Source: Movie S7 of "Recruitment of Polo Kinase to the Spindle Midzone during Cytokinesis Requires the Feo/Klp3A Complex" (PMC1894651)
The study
The authors film GFP-tagged proteins in living Drosophila S2 cells (DMEL strain) during cell division, deplete individual kinesins and microtubule-associated proteins by RNAi, and test what the kinase Polo needs in order to localize during cytokinesis.

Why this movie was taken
Feo (Fascetto, the fly PRC1) is a microtubule-associated protein. To help interpret what happens to Polo after Feo depletion, the authors also followed a different protein, the kinesin Pavarotti (Pav, the fly MKLP1). Cells stably expressing Pav::GFP were treated for 72 h with dsRNA against Feo and filmed from prometaphase; Movie S6 is the untreated control. Single greyscale panel: brightness is Pav::GFP, the only marker; DNA and microtubules are not labelled. Spinning-disk confocal, 100x lens, 25°C; each frame is a maximum intensity projection of 10 sections 1 µm apart. Frames are 30 s apart, 34 frames, so about 16.5 min. No clock or scale bar is seen in the frames supplied; pixel size is not given.

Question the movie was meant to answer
Where is Pav::GFP in a Feo-depleted cell as it divides, and does its distribution change over time?

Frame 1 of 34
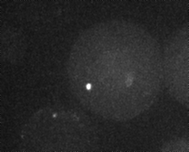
Pavarotti is a plus-end-directed kinesin that pairs with RacGAP50C (Tumbleweed) to form centralspindlin. In other work, this complex is held off microtubules before anaphase. It then gathers on overlapping antiparallel plus ends in the central spindle and on equatorial microtubules near the cortex, where it helps Pebble, a RhoGEF, activate Rho1 and build the contractile ring. It ends up in the midbody. Feo normally crosslinks the antiparallel overlaps, so its depletion asks whether Pav can still find the equator, and stay in an ordered band there, when the central spindle is poorly bundled.

At this point the rounded cell holds most of its Pav::GFP in a dispersed pool, seen as an even haze with no equatorial band or furrow. That fits the stated prometaphase start, although unlabelled chromosomes and microtubules prevent independent staging. A faint patch inside the cell may be Pav at a spindle pole, as it is known to associate with centrosomes in fly cells, but no matching second pole is clear. The intense compact spot near the cell's edge is probably a midbody remnant from an earlier division, since Pav concentrates there; an aggregate of the tagged protein is also possible. Either way, it precedes this division and should not be read as new central-spindle recruitment.

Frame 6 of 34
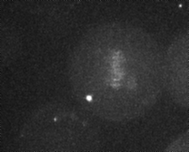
The cell has begun moving Pav from its soluble pool onto the spindle midzone, so it has probably entered anaphase. Pav::GFP is faintly enriched in mid-cell by frame 3 and broad by frame 4. By frame 6 it forms a narrower band crossed by short streaks, all within about 1.5 min. The streaks run across the band, as expected for Pav on microtubule bundles lying along the spindle axis. In other work, falling Cdk1 activity lets centralspindlin bind microtubules, and its plus-end motility and clustering then concentrate it.

Initial equatorial recruitment therefore does not need normal Feo levels, although residual Feo after RNAi cannot be excluded. The band stops short of the cortex and the cell is still round, so Pav gathers on interior microtubules before any visible furrowing. The dimmer cytoplasm fits recruitment, but bleaching could contribute.

The faint patch I suggested was a pole sits close beside one end of the band, off the likely spindle axis, so that identification now looks doubtful.

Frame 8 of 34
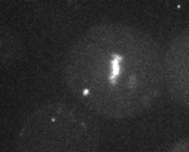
The cell is now loading Pav onto the midzone quickly and packing it together. Within a minute the faint band brightens several-fold, and its separate cross-streaks first sharpen and then merge into a nearly continuous plate. The plate is narrower along the spindle axis and roughly a fifth shorter across the cell. This fits Pav walking to microtubule plus ends and clustering there, while neighbouring bundles are probably drawn together. In other work, centralspindlin itself bundles microtubules, which could explain this compaction when Feo is low; residual Feo remains possible.

Soluble Pav is the likely source, but the cytoplasmic dimming is weak evidence because a neighbouring, non-recruiting cell dims too.

The plate has ragged, offset ends, which could be early disorder or ordinary unevenness. It still stops short of the cortex, with no clear furrow or cortical Pav. The faint patch beside it does not gain Pav, further weakening the pole interpretation.

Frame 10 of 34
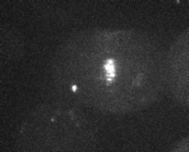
The cell appears to be starting to elongate while its Pav-loaded midzone gets shorter across the cell but less compact along the spindle axis. The cell's outline shortens across the equator and flattens beyond one end of the plate. The presumed midbody remnant and the faint patch move away from the plate in opposite directions, as expected if anaphase B and cortical contraction are stretching the cell. With no pole marker, I cannot separate those two forces.

Frame 9 still shows a dense bar with dim ends. By frame 10 it is wider along the spindle axis and split into offset spots and short streaks, probably Pav on separate bundles whose plus ends are no longer aligned. Weak crosslinking after Feo loss could let bundles slip out of register, but this is a single frame, and ordinary bundle rearrangement or focus could contribute.

Faint streaks near the flattened cortex may be Pav on equatorial microtubules, though they barely exceed background. No clear furrow has formed.

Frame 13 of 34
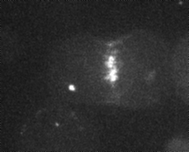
The cell has started to furrow, and Pav now bridges the interior midzone and the equatorial cortex. Faint Pav spots appear between the plate and one side of the cortex at frame 11, then strengthen and reach it by frame 12. By frame 13 that cortex is indented, with Pav at the notch and in a thin line along one shoulder. The opposite cortex carries only a weak streak, so Pav arrives unevenly. The cortical signal supports the tentative streaks noted earlier. It is probably Pav on peripheral microtubules meeting the furrow, though direct membrane association is possible. There, centralspindlin could promote Rho1 activation through Pebble, so Feo depletion has not blocked furrow initiation.

The equator narrows by only about a tenth in this minute and a half, to roughly four-fifths of its width in the round cell, as the remnant and faint patch move farther apart, consistent with continued elongation.

The plate looks more continuous at frame 12, then breaks into two offset, ragged lobes. Its disorder therefore fluctuates, rather than worsening steadily since frame 10, perhaps because bundles are weakly held together.

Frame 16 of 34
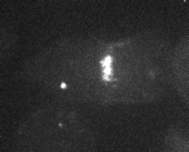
The cell is consolidating Pav into a denser midzone mass while its furrow makes little progress. At frame 14 the plate loosens into many fine, splayed streaks, with weak spots trailing toward the cortex on both sides. By frame 15 most of the Pav sits in a few bright clumps, and by frame 16 these join into a compact, ragged block with a small spur at one end. The dim fringe is lost as this happens, so peripheral bundles are probably drawn inward and merged, perhaps by centralspindlin clustering, although Pav could also detach and rebind.

The bridge to the cortex seen at frame 13 was therefore transient: the bright notch spot fades, leaving a faint link and a line along the same shoulder. The indentation deepens slightly at most, and the opposite cortex remains nearly flat. Dense midzone Pav has thus not yet been matched by a balanced, Pav-rich furrow.

The remnant and the faint patch each move slightly farther from the plate, consistent with continued, slower elongation.

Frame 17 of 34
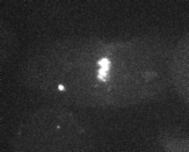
The cell keeps its Pav in one consolidated midzone mass, but is losing the Pav that outlined the furrow shoulder. That line drops to about half its brightness within 30 s, while a weaker haze between the mass and the cortex stays about as bright as before. The link is therefore thinned rather than broken. The equator does not narrow, and has hardly done so since about frame 14, so the furrow stalled while the cortical link was still bright. Pav on the shoulder microtubules may have detached, or the bundles carrying it may have shortened or shifted, although a single frame cannot show that the loss will last.

Inside the mass, the spur is gone and the ragged block has become two joined, offset lobes, slightly shorter across the cell. Clustering is therefore holding the bundles together without aligning them, as might be expected with little Feo to lock antiparallel overlaps in register. A few dim specks remain beyond one end, probably Pav on stray bundles.

The plate, remnant and faint patch shift in roughly the same direction as a spot in the neighbouring cell, so this is mostly drift and shows no clear further elongation.

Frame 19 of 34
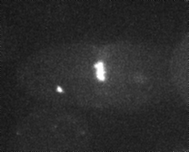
The cell is drawing its Pav-loaded midzone into a tighter, better-aligned bar while its furrow remains stalled. Over one minute the two offset lobes merge, and the mass becomes roughly a fifth shorter across the cell and slightly narrower along the spindle axis. Only a small shoulder at one end still breaks its outline. Centralspindlin clustering is probably gathering bundles whose plus ends now lie closer to register, so low Feo does not prevent late compaction. This qualifies my last note that clustering failed to align them. The core is saturated, so neither the amount of Pav nor finer internal order can be judged.

The stray Pav specks beyond the other end disappear, either incorporated or released. The first notch flattens and the cell becomes almost straight-sided: the daughter regions have slimmed while the equator has kept its width. Only a weak haze of Pav still spans the gap to that cortex, and the shoulder line is nearly gone. Contractile activity at the equator may have weakened, or tension along the elongated cell may have pulled the notch flat.

The faint patch dims and moves toward the plate beyond the general drift, making it an unreliable landmark for my earlier elongation estimates.

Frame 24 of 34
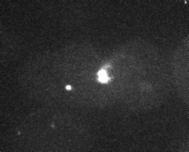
The cell has resumed furrowing, mainly from the side where the notch had flattened, and has strengthened the Pav link between that furrow and the midzone. A faint Pav spot and shoulder line return by frames 20–21, when the equator begins to narrow again. By frame 22 fine streaks fan from the mass toward the notch, and by frame 24 they have shortened into a brighter tuft while the notch deepens. Pav-bearing peripheral bundles are probably being gathered as the cortex moves inward. In other S2 cells, Pav-rich bundles assembled near the equatorial cortex are carried in by contraction and usually pulled into the main midzone [PMC6398982]. The opposite cortex has at most a shallow dip, so ingression remains lopsided.

The aligned bar of frame 19 does not last: it becomes about a quarter shorter across the cell but wider along the spindle axis, ending as a lumpy clump with small projections. Centralspindlin probably still clusters bundles without holding their plus ends in a flat plate, as weak Feo crosslinking would predict; tilting could also contribute.

The remnant moves toward the midzone, so it too is an unreliable landmark for my earlier elongation estimates.

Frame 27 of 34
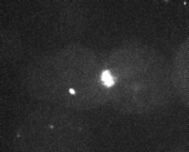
The cell is gathering its furrow-side Pav into the main midzone mass while ingression becomes less lopsided. The tuft of Pav-bearing bundles shortens at frame 25 and joins the mass by frame 26, as the shoulder line fades. The bright core lengthens slightly toward the notch as this happens, so incorporation is more likely than simple release. Centralspindlin clustering could reel the bundles in, and the advancing furrow could also press them inward.

The notch deepens a little, and the opposite cortex, at most dimpled before, now shows a clearer indentation. No Pav enrichment is detectable there, although the saturated core could hide a weak signal. Rho1 signalling probably acts on both sides even with Feo reduced, though mechanical tension could also draw the second side in.

The mass is still not a flat plate: by frame 27 it is two offset lobes with a ragged edge. It shifts away from the deeper notch together with the remnant, so whole-cell movement may explain part of that displacement.

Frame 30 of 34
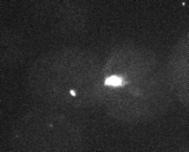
The cell is remodelling its Pav-loaded midzone from a structure broad across the equator into one stretched along the spindle axis, and the mass is slipping out of the division plane into one daughter. The mass rounds up by frame 28, extends a pointed projection into that daughter at frame 29, and by frame 30 is about a third shorter across the cell but distinctly longer along the axis. It had been centred on the waist at frame 24; now its trailing end lies just beyond the narrowest point and almost all of it is on one side. The remnant barely moves over the last 1.5 min, so this is more than whole-cell drift. Midzone Pav is therefore probably not firmly anchored at the division plane.

With little Feo to lock antiparallel overlaps, bundles could slide or splay lengthwise and be drawn toward one pole, leaving Pav spread along them. Direct squeezing by the furrow is less likely: in projection the waist is still about half the width of the round cell and some three to four times wider than the mass. Rotation of the mass could contribute, but the rounded intermediate and new projection favour reshaping.

The original notch deepens, and a faint Pav line reappears along its shoulder. The opposite side looks more stepped, mainly because one daughter bulges past the waist rather than because that cortex moves in. Abscission is not evident.

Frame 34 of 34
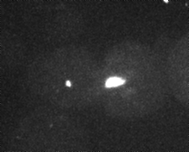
The cell has stopped rapidly remodelling its Pav-loaded midzone, and now holds it as one smooth, elongated body lying on one daughter's side of the waist. The fuzzy fringe and fine projection are lost by frame 31 as the body lengthens slightly, so outlying bundles were probably gathered in. After that it only tapers and tilts a little. It moves no farther into the daughter, but it does not return to the division plane either, so the displacement seen at frame 30 lasts to the end.

The faint Pav line on the furrow shoulder persists to about frame 32, then breaks up and fades. Further ingression is slight: the waist remains about half the width of the round cell in projection, and abscission is not seen. The body is still far larger than the presumed midbody remnant, so Pav has not condensed into a mature midbody, and the two daughters are still broadly joined.

With Feo reduced, Pav therefore reaches the midzone and stays concentrated there until late, but its arrangement changes repeatedly, ending stretched along the spindle axis and off-centre. In worm embryos lacking the Feo relative SPD-1, the central spindle breaks and midzone centralspindlin drops sharply [PMC4557309]; nothing so complete is seen here. Feo probably contributes more to ordering and centring Pav's microtubule bundles than to recruiting it, though residual Feo remains possible.

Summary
Pavarotti, as part of centralspindlin, accumulates where microtubule plus ends meet at the midzone and helps signal furrow formation. In this Feo-depleted cell, Pav began as a dispersed pool (0 min). It became faintly enriched in mid-cell by about 1 min, formed a streaky band by 2.5 min and packed into a dense plate by 3.5 min, probably during anaphase.

The cell then began to elongate, and the plate split into offset bundles (4.5 min). Furrowing started on one side, with a Pav bridge to that cortex (6 min). The equator stopped narrowing from about 6.5 to 9 min; the bridge faded to a haze and the notch flattened, while the midzone alternated between splayed, lumpy and bar-like forms. Pav linked midzone and furrow more strongly again as ingression resumed (9.5–11.5 min), and the opposite cortex indented more clearly by 13 min.

The Pav mass then went from broad across the equator to stretched along the spindle axis and moved off the waist into one daughter (14.5 min), where it stayed as one smooth body until 16.5 min. The waist was still about half the round cell's width in projection, and abscission was not seen.

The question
Pav::GFP reaches the midzone and stays concentrated, with a weaker, fluctuating pool between the midzone and the furrowing cortex. Its distribution clearly changes: dispersed (frame 1), streaky band (6), plate (8), offset bundles (10), midzone plus cortex (13), offset lobes (17), clump with a furrow-side tuft (24), and an axially stretched, off-centre body (30–34).

The untreated cell of Movie S6 also starts with separate, offset Pav streaks and outlying specks, and its bar later becomes lumpy, so those features alone do not show Feo loss. What differs is that its Pav soon forms a narrow transverse bar, stays so for about 18 min, and then shortens into a compact spot without an axial stage. This suggests that Feo helps order and centre Pav rather than recruit it, but that remains an inference: there is one cell of each kind, residual Feo is possible, the control's poles and furrow are not clear, and saturation hides order inside the late mass.

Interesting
1. The Pav link to the first furrow fades and strengthens again around a pause in ingression (frames 13–24). The equator stops narrowing by about frame 14, while the link is still bright, so loss of the link did not obviously cause the pause; ingression resumes as spots and streaks return. Peripheral microtubules may sustain local Rho1 signalling, or the furrow may simply gather them. Confidence is high for the sequence, low for cause. Image Pav with tubulin and a Rho1 activity sensor in many control and depleted cells.

2. The midzone mass turns from transverse to axial and leaves the waist for one daughter (frames 24–34). Poorly locked bundles may slide and be pulled toward one pole, but rotation or normal midbody formation could contribute: in the control Polo::GFP cell of Movie S2, Polo also becomes axially elongated late in cytokinesis. Confidence is high for the shape change, moderate for the displacement because this is a projection, and low for mechanism. Use unsaturated 3D imaging with pole and membrane markers, and photobleached marks on microtubules.

3. The compact spot present from the start remains bright and separate throughout. If it is a midbody remnant, its Pav may exchange little with the new midzone. Confidence is moderate that it is a remnant, low on exchange. Stain for other midbody proteins and bleach the spot to measure recovery.

